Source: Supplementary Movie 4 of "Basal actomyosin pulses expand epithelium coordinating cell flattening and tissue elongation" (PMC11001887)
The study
The authors film the follicle cells that cover the growing oocyte in egg chambers dissected from female flies and kept in culture medium, slightly compressed to reduce their curvature. They study how cell shape and the actin-myosin networks at the basal (outer, matrix-facing) side of these cells relate to tissue growth, and compare wild type with epithelia in which Rac1, Rho1 or focal adhesions are altered.

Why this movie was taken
It is the wild-type (WT) reference for the altered backgrounds. E-cadherin-GFP marks cell boundaries and LifeAct-RFP marks F-actin, both viewed at the basal domain. Left panel: E-cadherin alone (grey). Middle: LifeAct alone (grey). Right: merge, E-cadherin green and LifeAct red. In the merge, P marks the posterior side (right) and A the anterior side (left). Printed stage labels are the authors' own. The clock is in minutes, 0 to 120, with 25 frames (about 5 min apart). Scale bar 10 µm.

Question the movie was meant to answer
How do the outlines, size and position of wild-type follicle cells and their basal F-actin change over time, if at all, and does this differ between regions of the tissue?

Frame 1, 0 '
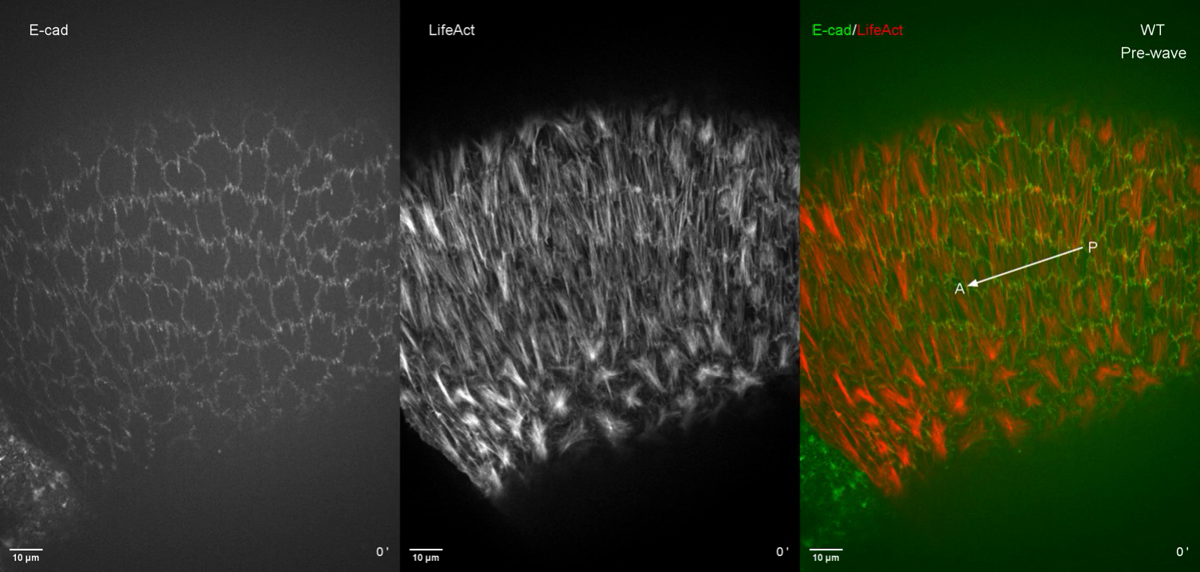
The follicle cells form a one-cell-thick sheet around the oocyte, with their basal sides against the basement membrane. In earlier work on this tissue, parallel basal F-actin bundles anchored there by integrin adhesions carry myosin II, which contracts periodically from stage 9 to 10B [PMC5399299]. Running around the egg chamber, they act like a corset that resists widening as the oocyte grows and so favours elongation. Cadherin junctions join neighbouring cells, so tension and shape changes can pass between them. The movie asks whether wild-type cells hold their basal shape and actin order over two hours, and whether regions differ. Frames 5 minutes apart will sample individual pulses poorly but should capture slower change.

The authors label this state "pre-wave". E-cadherin outlines a continuous sheet of polygonal cells, typically about 100 µm² basally, with serrated boundaries between the stacked rows, probably where bundle ends pull on or interdigitate across the junctions. LifeAct shows dense bundles within about 15° of perpendicular to the A–P axis across the sheet, fanning by some 20° from anterior to posterior, so the corset is well aligned. Order is not uniform: anterior cells carry brighter bundles, and cells along one lateral margin hold compact, star-like F-actin. These could be regional contractile states, although curvature and compression at the edge may contribute. One frame cannot show whether any region is contracting.

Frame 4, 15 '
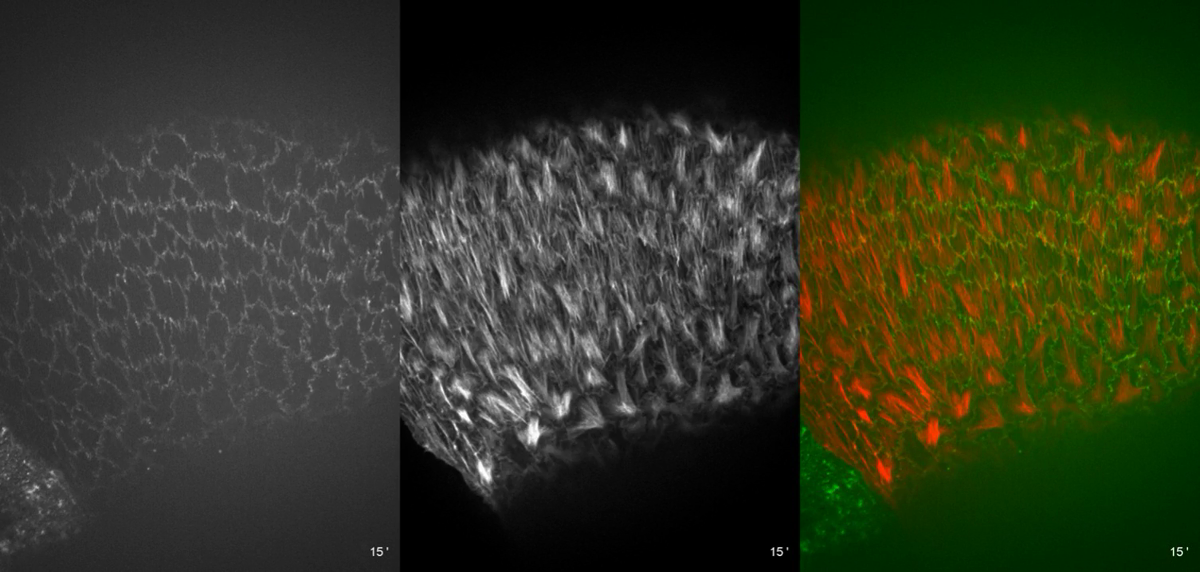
The basal surface of the epithelium is shrinking and crumpling as the tissue enters what the authors label "ruffling" from 5'. Posterior cells change most: their typical E-cadherin outline falls from about 105 µm² at 0' to about 70 µm² by 15', while their borders become crooked without parting. LifeAct loses its even texture over the same minutes, as long, near-continuous bundles give way to shorter, brighter tufts and wedges separated by darker gaps, most clearly toward the posterior and the lateral margins. Central bundles keep their orientation, so the cells are regrouping F-actin rather than losing alignment.

Probably, myosin is drawing bundles together within individual cells, out of step with their neighbours, so basal areas shrink and unequal pulls buckle the shared junctions. In the authors' wild-type movie with a myosin marker, ruffling cells do hold compact central myosin patches. Altered matrix anchorage or slackening of the sheet could also contribute; neither myosin nor adhesions are labelled here. Similar clumps now appear well beyond the lateral margin that had the stars, making a purely local edge effect less likely. No front is yet sweeping across the tissue.

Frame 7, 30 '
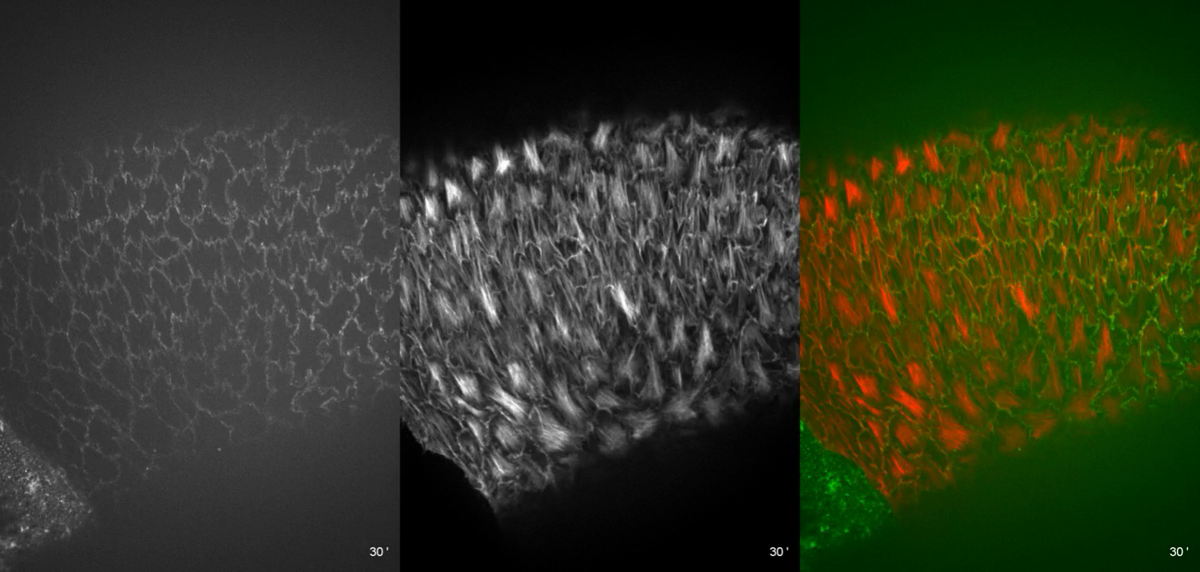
The basal actomyosin network is becoming a patchwork, with neighbouring cells in different states, while the sheet stays basally shrunken. Posterior outlines remain about a third smaller than at 0', and central and anterior cells are now somewhat smaller too. Along both anterior lateral margins, cells concentrate F-actin into compact, bright blocks; on one side a row of them brightens steadily from about 20'. On the other, the brightest star from 15' gives way to broader bundles, so individual cells can leave the condensed state. One central cell brightens by 25' and stays bright at 30' while its neighbours do not, which favours cell-by-cell contraction cycles over a spreading signal.

Dark gaps have opened between bundles in many central cells, and LifeAct now traces scalloped borders matching E-cadherin. Their stress fibres are probably regrouping more than being lost, since the centre is no dimmer relative to other regions; a slight focal shift could add to the exposed borders. The straight junction rows have become more zigzag, as expected if strongly bundled cells tug on weaker neighbours. Junctions remain continuous, bundle orientation persists, and no travelling front is evident.

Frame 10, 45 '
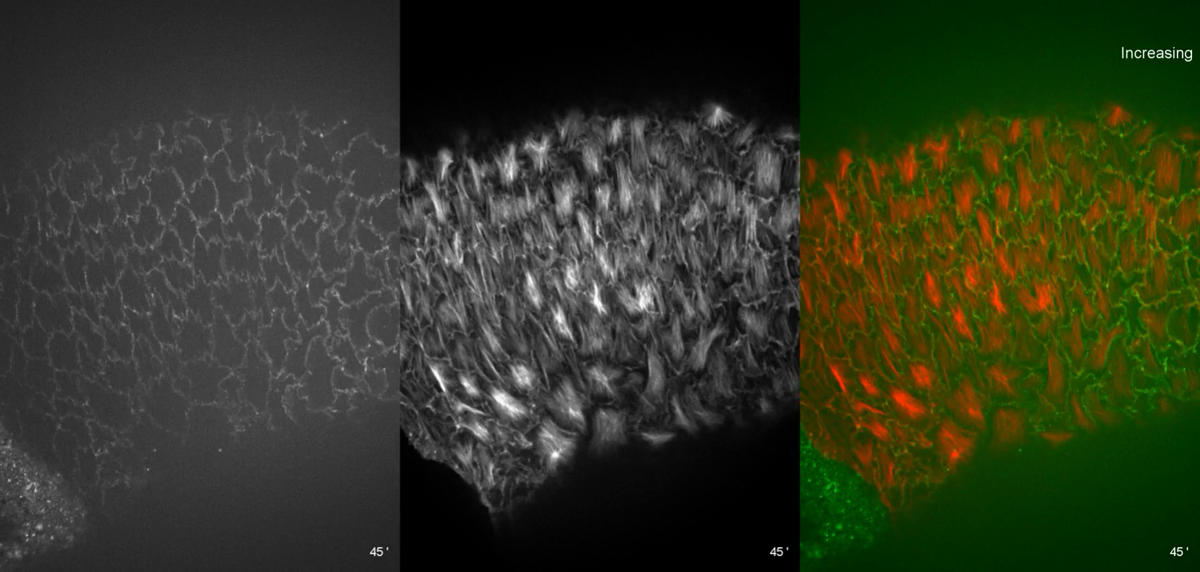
The epithelium is nearing the end of its shrunken, ruffled phase, and only a few posterior cells have begun to open. The typical posterior outline is still well below its size at 0', and many borders there remain strongly crumpled, but by 45' a few cells near the posterior, especially by the lateral margins, are larger and rounder, with LifeAct spread into broader, dimmer blocks separated by dark gaps. The authors' "Increasing" label, placed at the posterior, probably marks the onset of this basal enlargement.

Posterior F-actin is already weaker relative to the centre than at 0', before most cells there have widened. Farther from the posterior, F-actin is concentrating instead. The bright central cell of 30' weakens by 35', but from 40' several cells in that neighbourhood brighten, one with a broad, cupped array, and by 45' they form a loose cluster. Along one anterior lateral margin, bright blocks splay into stars and fade somewhat.

Probably, the opening cells are rearranging bundles that had bunched up during ruffling, or being stretched by neighbours; flattening against the coverslip could also enlarge outlines. Only a sustained advance of enlargement would show a wave, and that is not yet visible.

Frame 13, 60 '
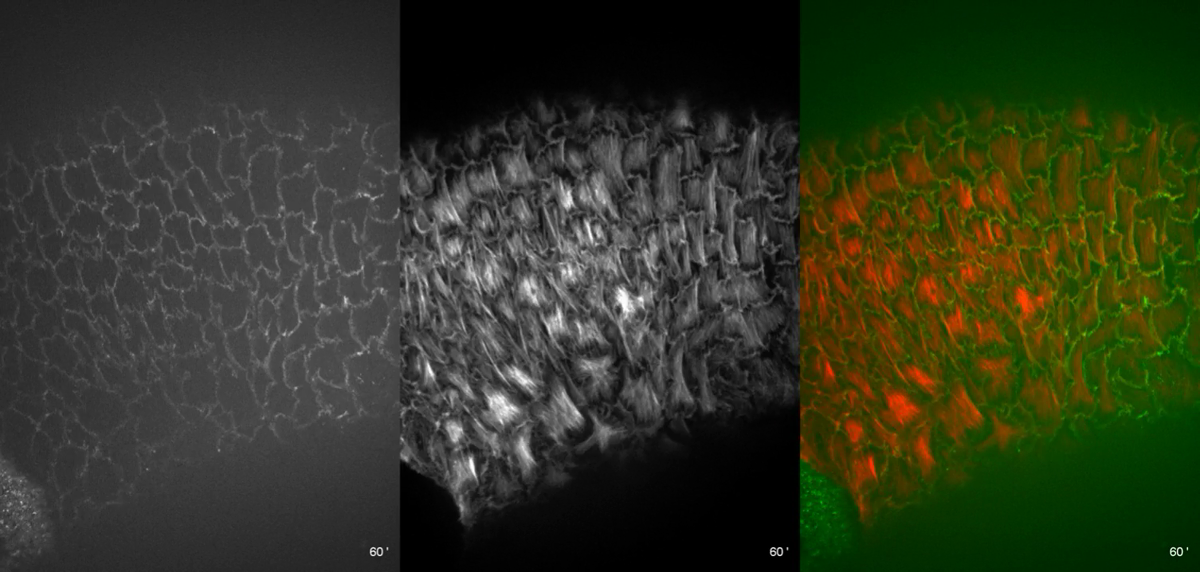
The posterior of the epithelium is unfolding and beginning to push anteriorly. The authors mark "Spreading" at 55'. By 60' posterior cells form taller, brick-like outlines with straighter side borders, although the row junctions stay jagged; their typical area is recovering from the ruffled minimum but is still below that at 0'. Posterior cells shift some 4–7 µm toward the anterior between 45' and 60', while central and most anterior cells move only about 1 µm. The sheet is therefore not drifting as a block; tissue between the two regions is being shortened along A–P. More anterior central cells remain narrower, with bright bundles, so a graded transition crosses the tissue.

At the anterior edge, the granular mass beyond the sheet, probably the nurse-cell compartment, recedes about 10 µm from 50', which would fit nurse cells emptying into the oocyte.

Posterior LifeAct is evenly spread and dim, with borders clearly traced. Probably, cells take up slack in their ruffled borders as their basal surface spreads. This need not mean that contractility is lost: in the authors' wild-type movie with a myosin marker, enlarging cells carry compact central myosin patches. Local cycles continue ahead: the central cell with the cupped array is bright at 50', dimmer at 55' and bright again at 60'.

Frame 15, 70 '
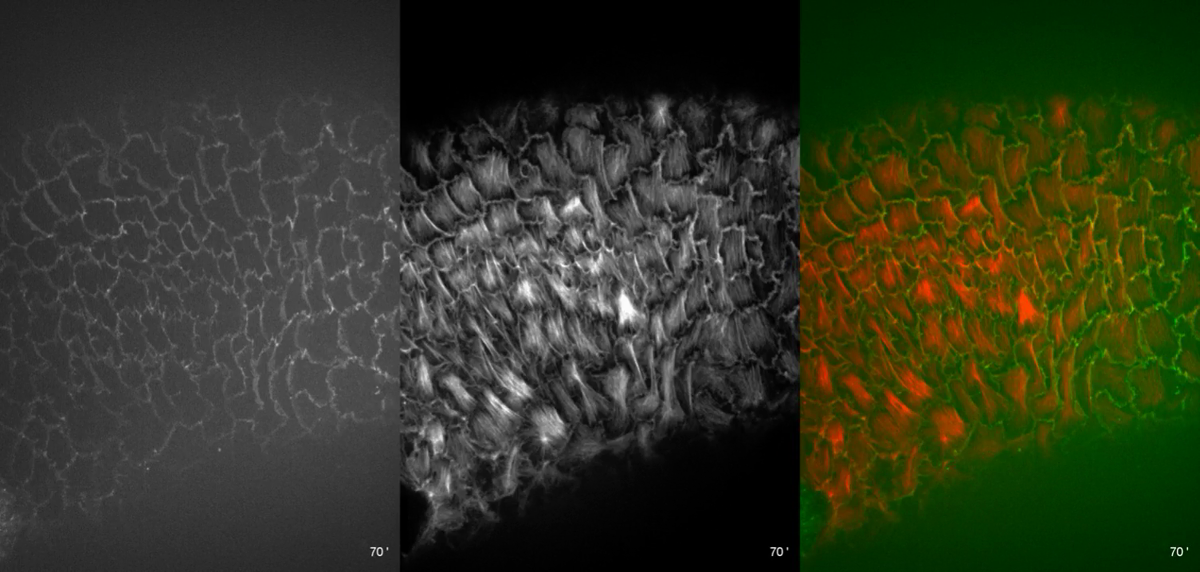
The posterior cells are enlarging and compressing the cells just ahead of them. By 70' the typical posterior outline has grown from about 80 to about 100 µm² and is broad and rounded, filled with dim, evenly spread LifeAct. Over the same 10 minutes posterior cells move about 5 µm toward the anterior and anterior cells about half that, and the typical outline in the middle of the sheet drops from about 80 to about 55 µm². Next to the enlarged cells, near one lateral margin, several cells are now thin, bowed strips with closely spaced junctions. Probably, they are squeezed as neighbours expand; active narrowing could add to this.

Along the other lateral margin, cells well toward the anterior lose their ruffles and take on broad, fan-like bundles, without yet exceeding their size at 0'. The unfolding therefore looks curved, wrapping around a smaller central group. The granular mass at the anterior has almost left the view, so the anterior end is still receding.

The brightest central F-actin mass draws into a compact wedge and stays bright throughout, although its borders are hard to follow. In contrast, a bright anterior lateral block splays and dims while its neighbour rounds into a radiating array, consistent with unsynchronised turnover. Cells remain joined throughout.

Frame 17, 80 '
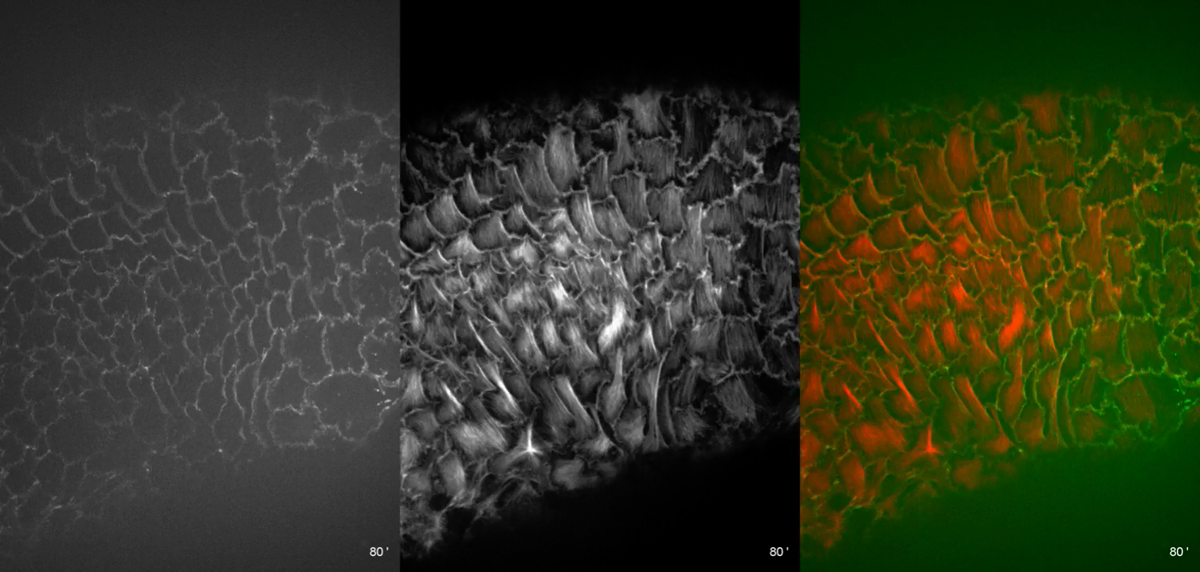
The posterior cells are now larger than at the start, and the whole sheet is moving toward the anterior. By 80' the typical posterior outline is about 120 µm², against about 105 at 0', while central cells stay near 60 µm² and F-actin-rich. Since 70' posterior cells have moved about 5 µm anteriorly and anterior cells 3–4 µm, so the central group is now carried along as well as crowded. Along one lateral margin, cells have smooth, bowed outlines with LifeAct fanned across them; they are larger than their central neighbours but about as large as margin cells were at 0', so they have mainly unfolded.

Near the opposite lateral margin, a cell's radiating array draws to a bright focus at 75', then a thin three-pointed star at 80', while adjacent cells occupy broad areas. Its basal surface is probably constricting, with neighbours taking up the space; loss of matrix anchorage could also let the bundles collapse inward. Nearby narrow cells condense F-actin into streaks, and the thin strips beside enlarged posterior cells persist, so narrowing and expansion remain side by side.

Centrally, two adjacent bright F-actin masses at 75' become one curved block by 80', either by merging or as one fades and its neighbour brightens.

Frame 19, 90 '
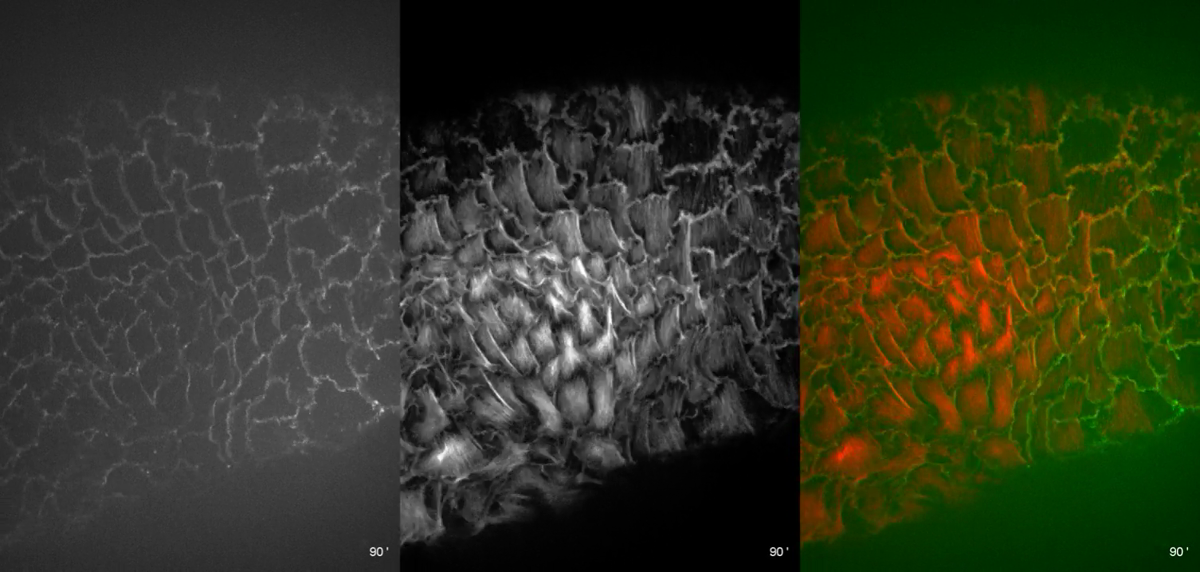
The epithelium is sharpening into two states: a central island of small, F-actin-rich cells, flanked posteriorly and along one lateral margin by wide cells with weak basal F-actin. Posterior LifeAct, about 0.86 of the central level at 0', is now about 0.46. By 90', several cells where that margin meets the posterior have nearly dark interiors, with LifeAct and E-cadherin mainly tracing scalloped borders. These cells have probably lost or thinned much of their basal bundle network, although stretching would dilute it and a focal shift could hide some bundles. Brightness is comparable only within a frame, because the display levels look matched across the movie.

The island's cells are no smaller than during ruffling, so the island may simply be tissue that never expanded, while enlarging cells continue to carry it a few micrometres anteriorly. Within it, the bright F-actin becomes shared among many cells as the curved block of 80' narrows into a tapered streak and dims, so individual cells seem to cycle while the group persists.

Near the opposite margin, the three-pointed star loosens into a faint, splayed array by 85' and is no longer distinct at 90', while an adjacent cell condenses its F-actin into a bright focus. This rapid reversal favours transient contraction over lasting detachment from the matrix.

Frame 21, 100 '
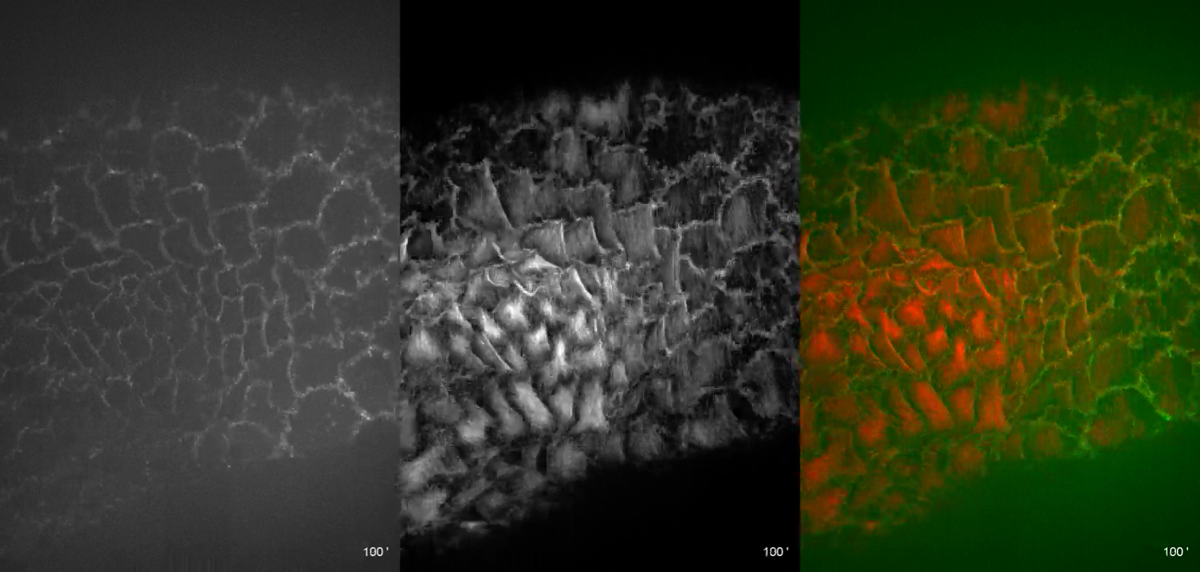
The enlarged cells are sliding past the central island, which keeps its small, F-actin-rich cells. Since 80', rows along the leading lateral margin have moved some 12–17 µm toward the anterior beside the island, whose cells have moved about 4–7 µm. Part of the apparent anterior advance of enlargement is therefore transport of already wide cells. Margin rows also stretch along A–P by nearly a fifth, while the island's posterior part shortens by a similar fraction. Posterior and margin cells have broad, rounded outlines by 100', and parallel bundle order there has largely gone, with LifeAct left mostly at scalloped borders in many cells. The response is not uniform: one tall, narrow cell keeps its F-actin amid wide neighbours.

Within the island, individual cells keep changing. The tapered streak at its posterior edge thins and disappears, yet the row of blocks toward the opposite margin stays bright, with dark gaps around many F-actin masses. Bundles are probably gathering inward as cells are crowded or contract, although softer detail at 100' makes the gaps and borders less certain.

Near the anterior lateral margin, the bright focus of 90' weakens at 95' and has dispersed by 100'. This again fits a short-lived contraction, superimposed on the slower regional expansion.

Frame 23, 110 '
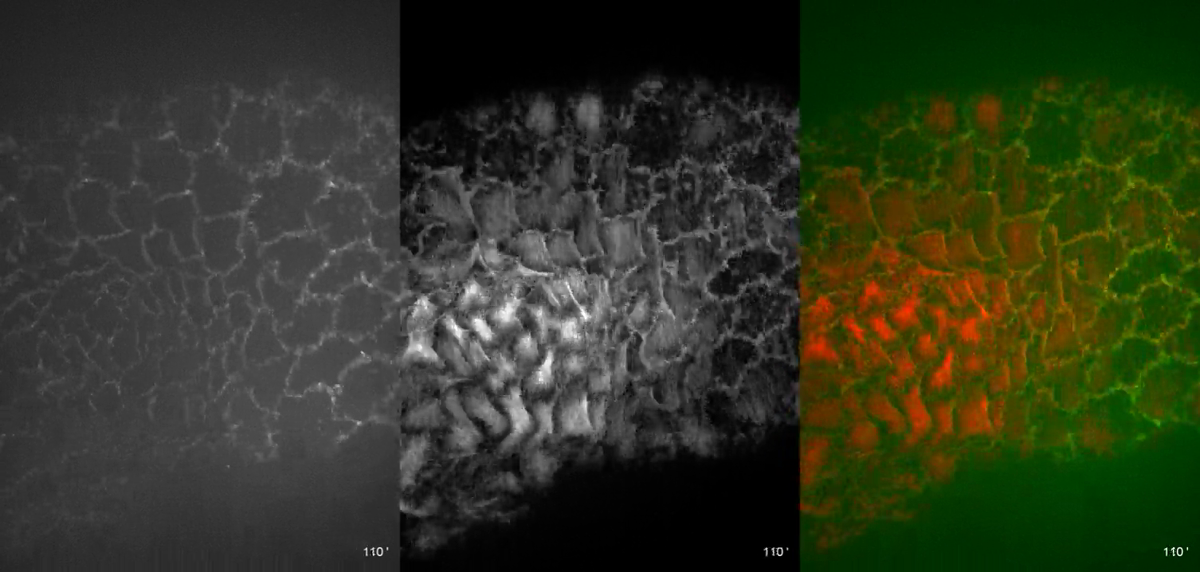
The epithelium is holding its two-state pattern while everything continues toward the anterior. Posterior and margin LifeAct remain a little under half the island's level, as at 90–100', so the contrast has levelled off. Many posterior cells are dark inside with LifeAct at scalloped borders, and an oval cell that showed clear bundles at 100' is now mottled, although finer detail is fading across the whole view and some bundles may just be blurred. Some narrow cells just posterior to the island are opening: one widens steadily from 100' into a broad outline with sparse, fanned bundles, so enlargement is reaching the island's edge. Bundle loss could let these cells stretch, or stretch could thin their networks.

Inside the island, F-actin keeps redistributing: curved strands along one lateral edge give way to compact blocks, and a bright mass near the posterior edge bends, then shortens. In the row toward the opposite margin, straight blocks become bowed or kinked, suggesting crowding by neighbours or uneven pulling. High F-actin does not block widening everywhere: the posterior-most block in that row stays broad and bright. At the leading margin, two F-actin-rich cells persist among dark ones while travelling anteriorly with them, so bundle loss remains cell-specific.

